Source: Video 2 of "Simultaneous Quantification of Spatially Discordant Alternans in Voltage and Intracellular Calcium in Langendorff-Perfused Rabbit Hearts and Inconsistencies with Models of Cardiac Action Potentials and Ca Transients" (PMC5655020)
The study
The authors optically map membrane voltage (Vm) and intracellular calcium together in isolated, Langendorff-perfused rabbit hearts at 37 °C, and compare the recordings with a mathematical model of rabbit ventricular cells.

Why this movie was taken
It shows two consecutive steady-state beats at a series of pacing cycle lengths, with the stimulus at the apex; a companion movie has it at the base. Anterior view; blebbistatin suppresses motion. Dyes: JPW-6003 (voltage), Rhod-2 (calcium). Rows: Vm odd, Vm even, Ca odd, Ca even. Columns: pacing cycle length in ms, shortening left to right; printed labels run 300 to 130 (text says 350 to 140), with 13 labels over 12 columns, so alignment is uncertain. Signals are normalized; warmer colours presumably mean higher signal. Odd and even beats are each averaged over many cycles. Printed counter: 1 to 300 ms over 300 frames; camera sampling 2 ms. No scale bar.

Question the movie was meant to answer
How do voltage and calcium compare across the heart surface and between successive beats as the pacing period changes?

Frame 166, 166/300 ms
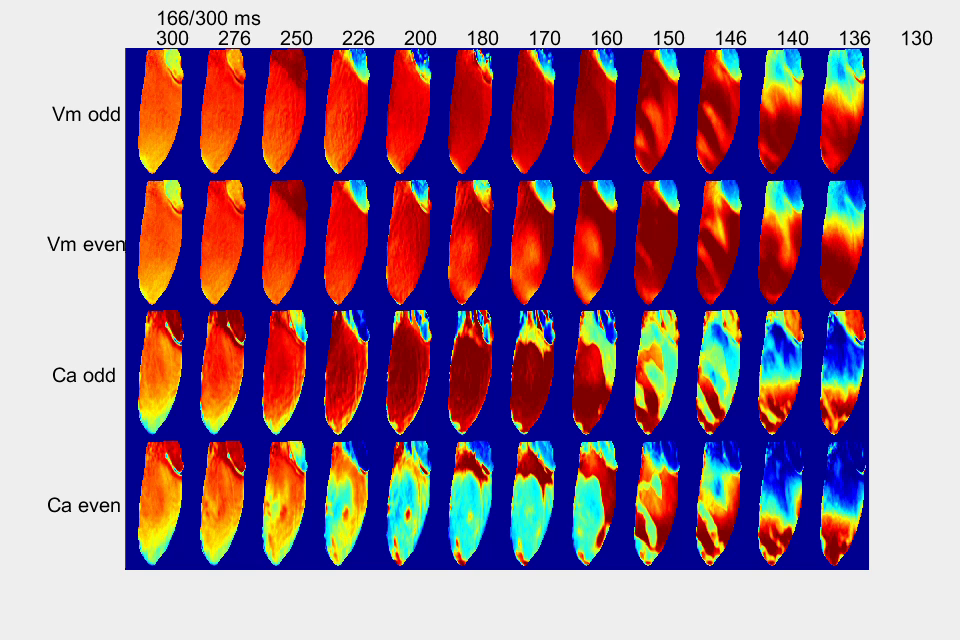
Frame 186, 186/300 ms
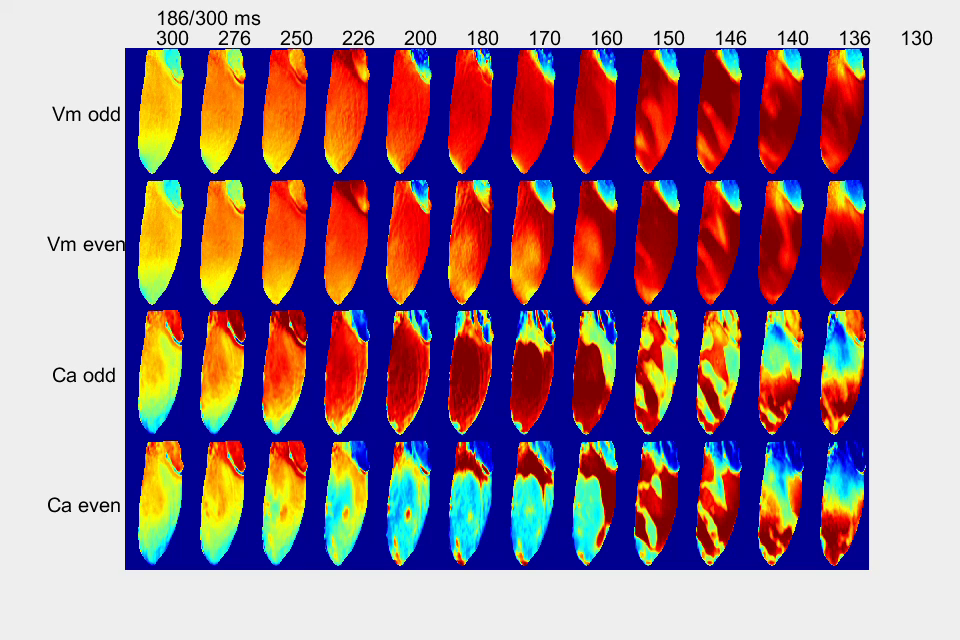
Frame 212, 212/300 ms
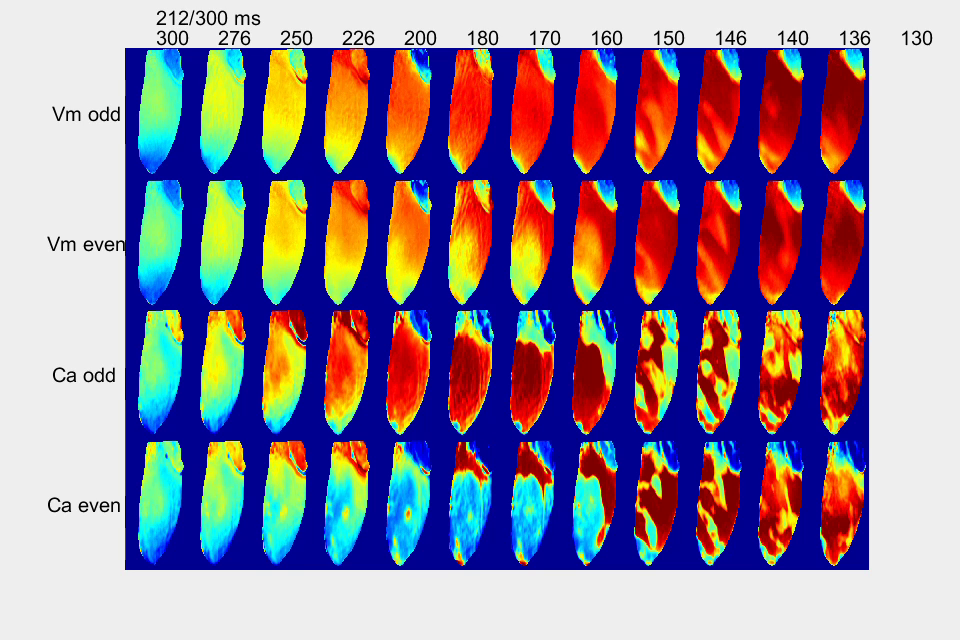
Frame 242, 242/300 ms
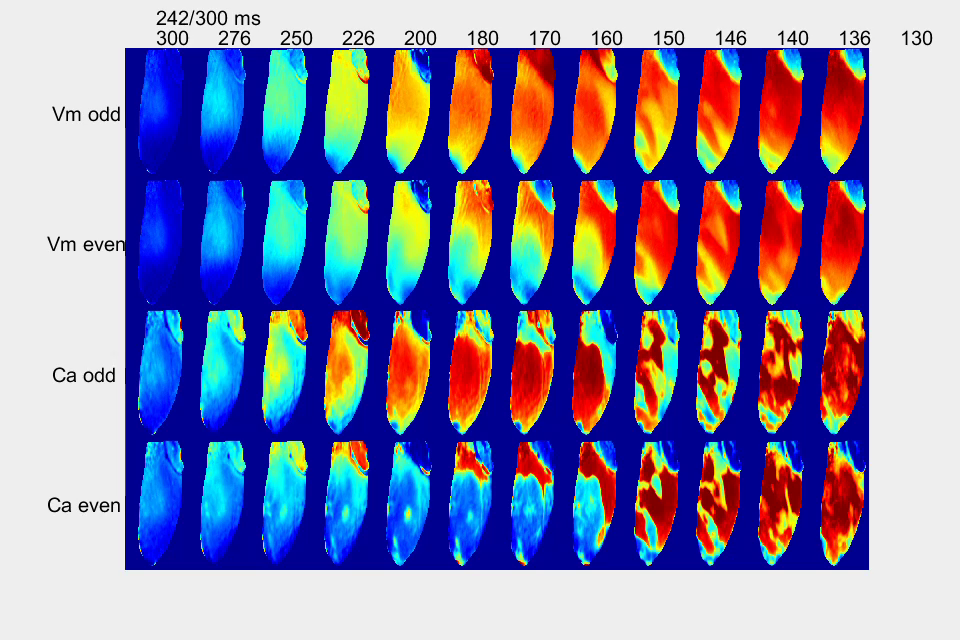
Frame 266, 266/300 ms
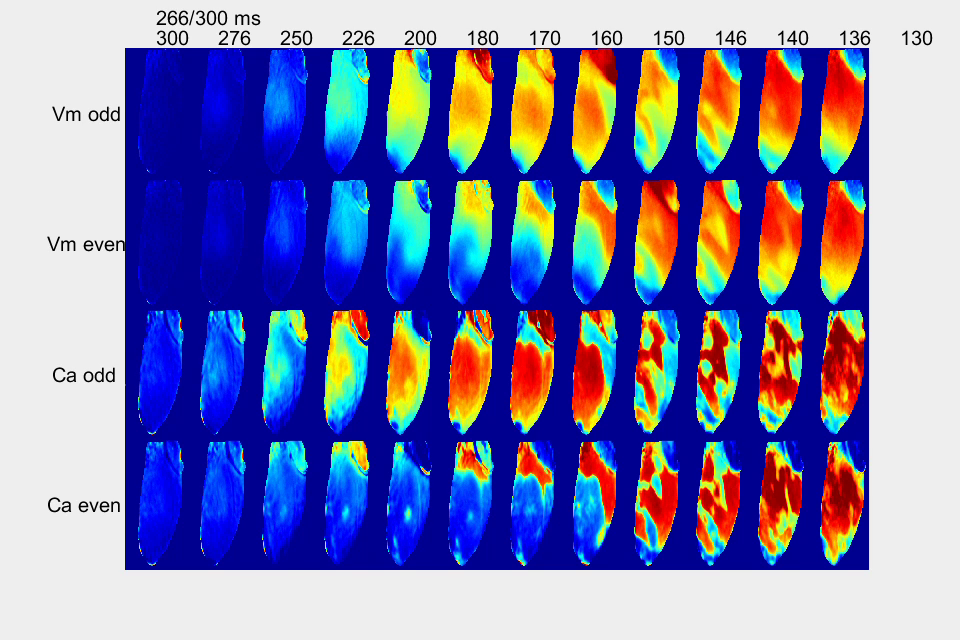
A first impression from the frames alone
Beat-locked calcium mosaic whose domains become smaller as pacing quickens, with much smoother voltage. Seen: calcium alternans changes from one mid-ventricular domain plus a basal band (sixth to eighth columns) to interlocking stripes and patches of opposite odd/even level (ninth and tenth), then to finer blotches (eleventh and twelfth). Voltage shows only broad, gentle bands. Inference: the pattern survives averaging over many cycles, so it is locked in place and is not random from beat to beat. Domains this small are hard to explain by conduction-velocity restitution alone, which predicts broad bands ordered along the wave path. Established: theory allows local calcium cycling instability to create sharp phase boundaries that voltage smooths by gap-junction coupling. The movie suggests a domain size that depends on cycle length in a whole heart. Unequal dye signal or per-pixel normalization could exaggerate the contrast.

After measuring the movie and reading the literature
Calcium alternans patches shrink with faster pacing
In one rabbit heart paced faster and faster, the areas whose calcium signal alternates strong-weak broke into smaller interlocking patches with sharper edges than the matching voltage bands, a real pattern that the source paper already maps and discusses.

When a heart is paced fast, strong and weak beats alternate, and neighbouring areas can alternate out of step. The first reader saw such calcium areas break into ever smaller interlocking patches while voltage stayed smooth.

What could not be tested comes first. There are two movies of one heart, with normalized signals, no drug and no reversed pacing order, so cause is open.

The pattern itself is real in 2 of 2 movies. Each column is one cycle stretched to the movie's length, so columns must not be compared frame by frame. I decoded the colours and measured every pixel from its own upstroke. At a 300 ms cycle calcium alternans is at noise level. At 160 ms there is one large domain and one opposing domain; at 140 ms there are nine domains. The calcium correlation half-width falls in 4 of 4 steps with apex pacing (17.9 to 6.9 pixels, 160 to 136 ms) and 4 of 4 with base pacing (15.6 to 8.9, 170 to 140 ms). Repairing the damaged frames at the end of the beat changes nothing. One result goes against a simple rule: judged by sign alone, or by border density, the patches stop shrinking between 140 and 136 ms, and domain count drops from nine to seven.

The contrast with voltage needs softening. At 150 and 146 ms voltage carries the same stripes in the same phase (sign agreement 0.94 and 0.91). Calcium differs chiefly in sharper borders, 3 to 6 times steeper in duration. This fits calcium varying locally while electrical coupling smooths voltage, but that is inference.

The layout is stable within a cycle length, since it survives averaging, yet in apex pacing it changes between cycle lengths: maps at 146 and 140 ms correlate 0.22. That speaks against dye loading. Base maps stay more alike (0.65-0.88), so some regional anchoring remains possible. Conduction effects cannot be excluded, because voltage has bands too and alignment with the wave path is barely informative.

The source paper already holds the finding. Figure 1B shows the snapshots, Figure 3C,D maps both signals to 136 ms, Table 1 gives steeper calcium nodes, and the text states greater calcium heterogeneity, more nodes at shorter cycles and dependence on pacing site. Figure 7 adds no spatial scale. Related rabbit and modelling papers show similar patches. What remains is a number, domain size against cycle length.

One lead: at the shortest cycles the voltage map matches calcium less well (apex r 0.55 and 0.37; base 0.57), even after edge repair. Signs still mostly agree, so this is loosening in one heart and not a result.

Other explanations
1. Conduction-velocity restitution sets the bands. For: node number rises with rate; stripes occur in voltage as well as Ca. Against: Ca gradient aligns only weakly with the activation gradient (cos-squared 0.49-0.64, isotropic 0.5); closed islands. This is a weak test since curved wavefronts and smoothing blunt it. Sole cause 0.2; contributor 0.6.
2. Pattern pinned by tissue structure or uneven dye. Against: apex Ca maps change between cycle lengths (r 0.67 for 150-146, 0.22 for 146-140, 0.10 for 140-136); apex-base correlation 0.16, 0.04, 0.33 at 150, 146, 140; correlation with the mean PCL 300 Ca map -0.06 to 0.34 in the mosaic columns. For: neighbouring base maps correlate 0.65-0.88, apex-base reaches 0.39 at 140 after shifting, and the one-domain map at PCL 160 correlates 0.69 with the mean PCL 300 Ca map, so some regional anchoring is possible. No baseline fluorescence is available. About 0.15.
3. Display or normalization artefact. Normalization appears shared by both beats (small Ca beat peaks near 0.4), so it cannot create opposite phase, but it can inflate weak pixels. Edge artefact excluded. 0.03.
4. Dye cross-talk. It would make the maps alike, not Ca finer. 0.03.

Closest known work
Nearest: PMC5655020 (source, opened): same data, same observation, same voltage-smoothing idea. Left as new: only a number, the correlation length against PCL.
PMC6516663 (opened by passages): rabbit hearts, dual mapping; discordant alternans in Ca at longer intervals than in voltage, islets smaller and irregular far from the pacing site, no relation of nodal lines to isochrones, patchier with verapamil. Differs: islet size tied to distance rather than cycle length.
PMC6933003 (opened by passages): baseline rabbit nodal lines follow propagation; with NS5806, abrupt patches unrelated to propagation, read as Ca-driven. Differs: needs drug, negative coupling.
PMC3877395 (opened by passages): model of Ca-driven discordant alternans; fine Ca domains coarsened by voltage, several Ca nodes clustered near one APD node.
PMC3630331 (opened by passages): canine voltage alternans with multiple nodal lines and islands, dependent on site and history.
PMC8874316 (opened by passages): same group, later APD and CaD alternans maps in several species, most pronounced in rabbit.

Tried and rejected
Same-frame odd/even comparison: rejected, panels are phase-stretched and arrival differs between beats. First colour decode returned nothing, redone with a lookup table. Unfiltered APD differences gave near-zero correlation with Ca at 140-136; excluding the base strip and median filtering raised it to Spearman 0.53 and 0.40, so complete uncoupling is not claimed. Edge artefact as the cause of the loosening: tested, rejected. Monotonic shrinkage all the way to 136 ms: not upheld by sign maps or border density. Pinning and wave-path orientation: neither accounts for the pattern, neither fully excluded. Size in mm not given: no scale bar, panels squeezed.

